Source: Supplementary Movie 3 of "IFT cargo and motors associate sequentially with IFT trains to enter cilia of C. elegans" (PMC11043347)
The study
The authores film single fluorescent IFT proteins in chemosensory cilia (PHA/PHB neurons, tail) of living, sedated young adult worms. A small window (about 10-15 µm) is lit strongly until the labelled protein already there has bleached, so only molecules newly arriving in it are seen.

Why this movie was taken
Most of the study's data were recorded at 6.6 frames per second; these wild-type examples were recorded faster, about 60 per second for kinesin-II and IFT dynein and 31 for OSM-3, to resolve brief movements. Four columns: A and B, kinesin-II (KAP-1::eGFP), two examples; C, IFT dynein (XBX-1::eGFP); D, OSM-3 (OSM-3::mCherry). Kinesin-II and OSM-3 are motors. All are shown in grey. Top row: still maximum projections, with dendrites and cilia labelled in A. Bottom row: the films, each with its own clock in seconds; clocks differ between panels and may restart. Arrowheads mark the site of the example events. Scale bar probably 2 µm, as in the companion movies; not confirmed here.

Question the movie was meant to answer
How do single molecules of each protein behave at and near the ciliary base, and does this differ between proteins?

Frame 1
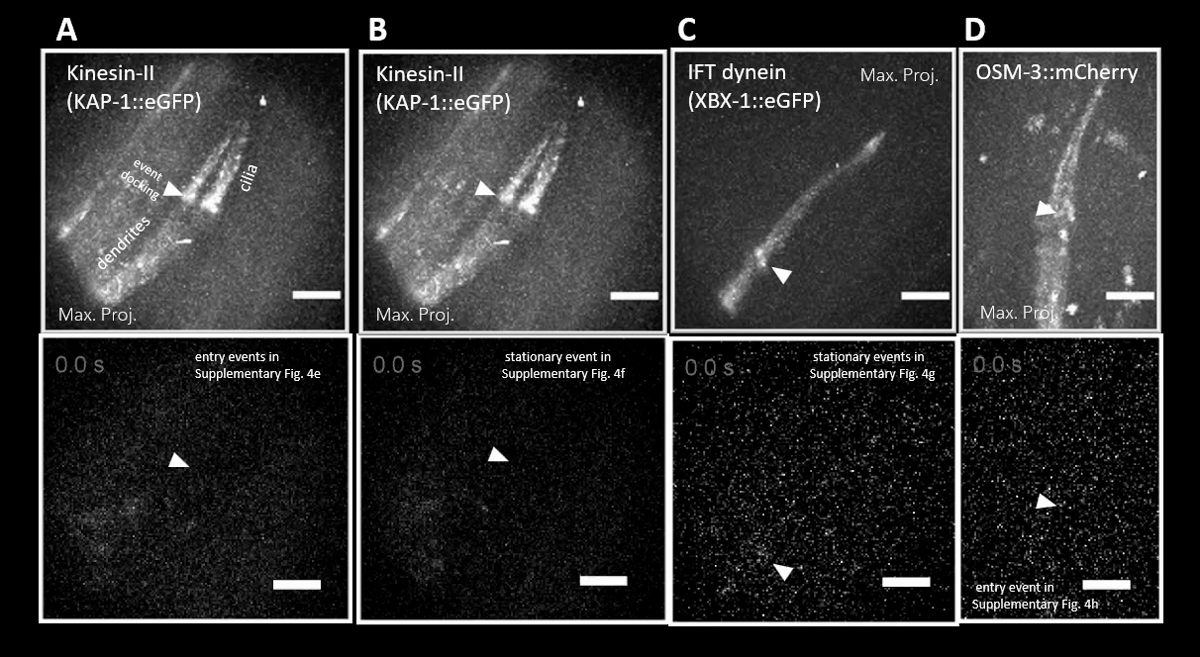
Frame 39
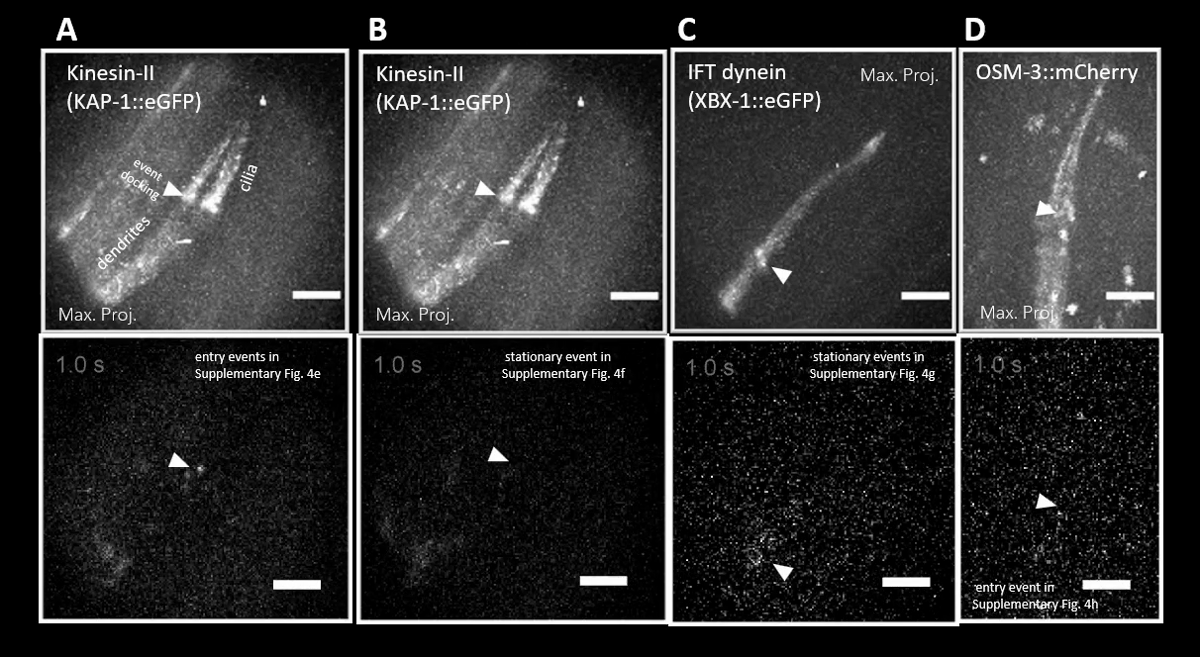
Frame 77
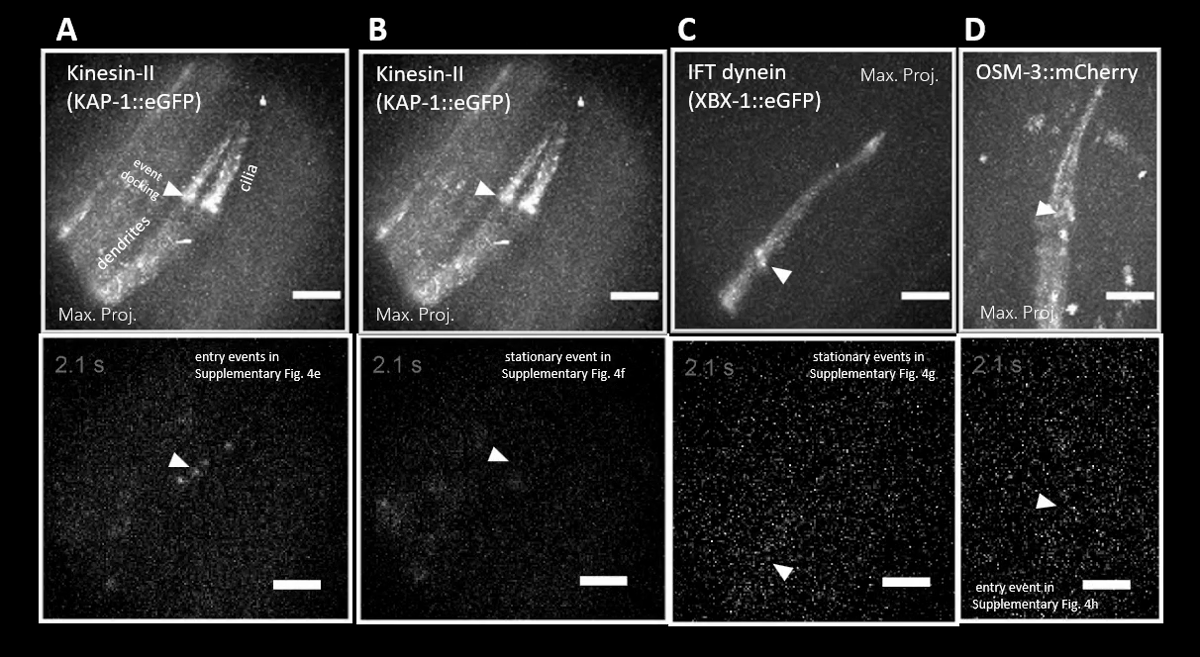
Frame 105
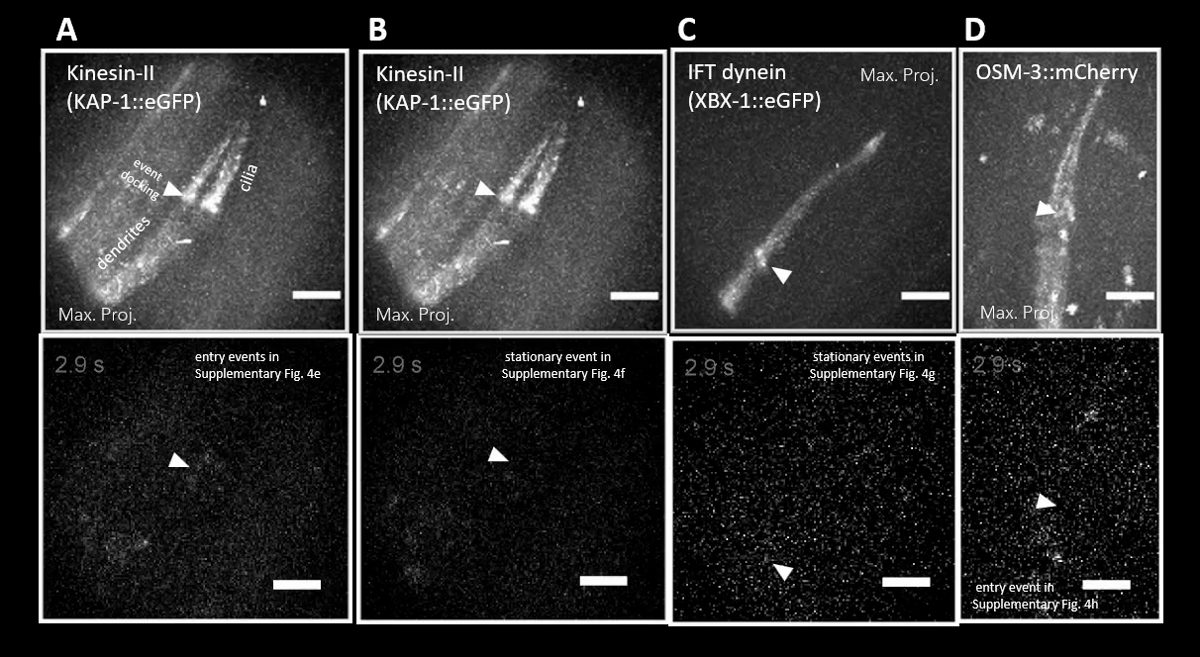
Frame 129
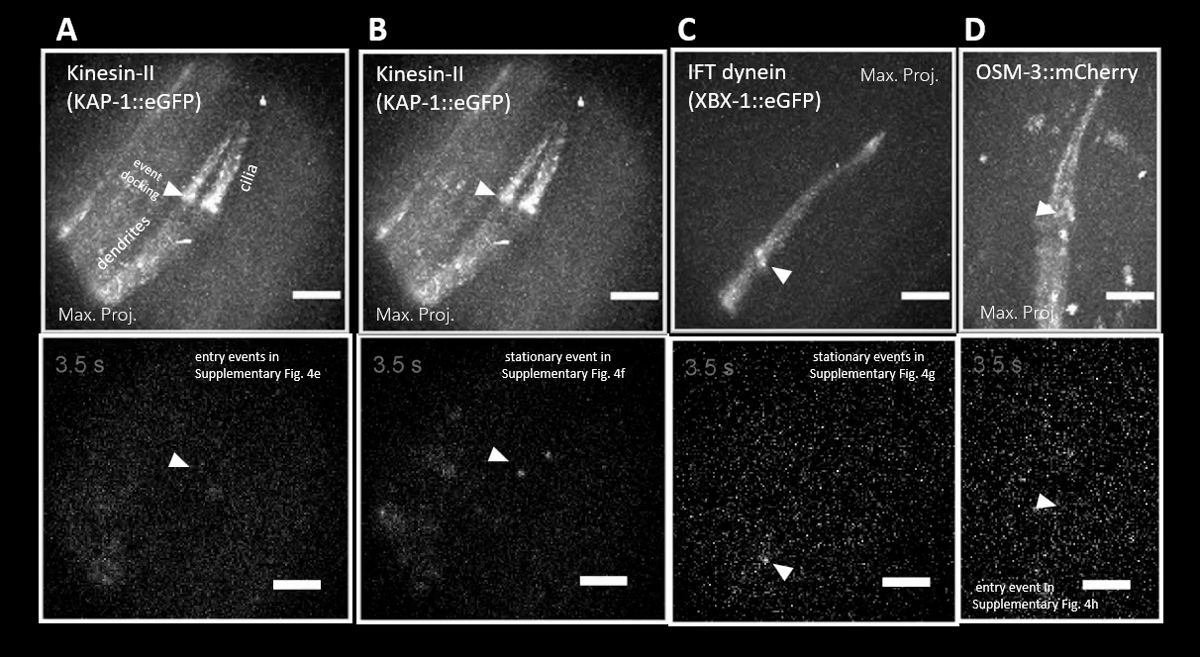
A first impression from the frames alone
OSM-3 seems to board something already moving, without a pause at the base. Seen: a compact OSM-3 spot appears beside the mark at about 1.1 s and advances almost at once along one line, with no pause longer than about 0.1 s. It can be followed for about 4.5 s. Dynein at its own base waits more than 1 s. Inference: OSM-3 joins a train after assembly, once it is moving, so motors would load in sequence rather than as one complex. This rests on one selected event, and the replay is not an independent repeat.

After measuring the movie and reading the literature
OSM-3 boards without waiting; paper already reports it
One OSM-3 motor lights up at the base of the cilium and starts inward within a fraction of a second while a dynein molecule in the same movie waits about a second or more; the event is real, but it is the example the authors chose to show what they already report from 419 tracks, and no film here shows whether the train was moving first.

IFT trains assemble at the ciliary base, and the question is when each motor gets on. The reader saw one OSM-3 molecule appear at the base in panel D and leave at once, and inferred that it boarded a train already under way. The test that would decide this, OSM-3 filmed together with a train protein, is not available here, so that step stays untested.

The event itself is real. The docking site is dark until frame 41 and then jumps several-fold. The spot follows one unbroken line for about 163 frames, far brighter than the same path shifted sideways or in time. The later copy is a loop of identical frames. About 100 nm is covered in six frames, with a slow start of about nine frames and then roughly double the speed. That excludes a long wait, but does not resolve the reader's 0.1 s limit. The same approach does find a pause where one exists: panel C dynein needs about 59 frames for 100 nm.

In Movie 2, 6 of 7 hand-picked wild-type OSM-3 tracks move 100 nm in under 1 s, and 1 of 7 takes 2.27 s. Among dynein events 5 of 7 hold still, but 2 of 7 leave as quickly as OSM-3. So the difference is a tendency. My OSM-3 average, about 0.9 s, is higher than the paper's 0.4 s, and the panel D event is quicker than all seven, as a chosen example may be.

Seconds read from this movie need care. All panels share one clock, the Methods give different rates, and the time bar of Supplementary Fig. 4h, read by eye, implies about twice the clock's interval. The order, OSM-3 quicker than dynein, survives each scale.

None of this is new. The paper says OSM-3 'primarily attaches to already moving trains', plots 419 tracks, gives mean measured pauses of 0.4 s for OSM-3, 0.9 s for kinesin-II and 1.8 s for dynein, and shows this event as a kymograph. Sequential loading is its Fig. 7. A reviewer noted that absent pauses do not clearly show moving trains, and the wording was softened. Related work on worm BBSomes and Chlamydomonas kinesin-2 fits stepwise loading.

Verdict: a correct observation and a plausible, unproven interpretation, both already in the source paper.

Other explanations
1. OSM-3 docks on an assembled, paused train that departs within a few frames, or its docking triggers departure. For: slow first ~9 frames then about twice the speed, though the paper reports speed rising along the transition zone for all tracks, which explains this as well; docking zones overlap with dynein; a reviewer objected that the results do not clearly show binding only to moving trains. Against: short mean pause over hundreds of tracks. About 25% for this event; untested.

2. Selection or visibility: a fast event was chosen, or an earlier wait was out of focus. For: it is the example picked for Supplementary Fig. 4h and is quicker than all 7 Movie 2 tracks. Against: dark site until frame 41, then an abrupt jump. About 15%.

3. OSM-3 walks in without a train. A single colour cannot exclude it; the paper's model has train binding relieve autoinhibition of kinesin-2. About 5%.

4. Noise or display artefact: rejected by shifted-path controls.

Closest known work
PMC11043347 (source, opened): same event, measure and conclusion. Nothing is left as new in the main finding.

PMC11970479 (opened, passages): same group, 2025. BBSomes dock at the base, pause briefly, then enter. Same assay and logic, different proteins; no OSM-3 pause data in the passages read.

PMC5451262 (opened, passages): Chlamydomonas. FRAP and gap analysis place IFT-A early and kinesin-2 later. Same idea of sequential loading; differs in organism, kinesin type and in being ensemble data.

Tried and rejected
Replay as an independent repeat: rejected, identical frames. Duplicated frames hiding a pause: none in panel D; Movie 2 had duplicates and was cut to 262 unique frames. Noise track: rejected with lateral and temporal controls. My first reading that about 2 of 6 Movie 2 OSM-3 tracks linger 1-2 s was corrected by a uniform 100 nm measure on seven tracks: only 1 of 7 takes over 1 s. A first projection script ran out of memory and was redone on crops.

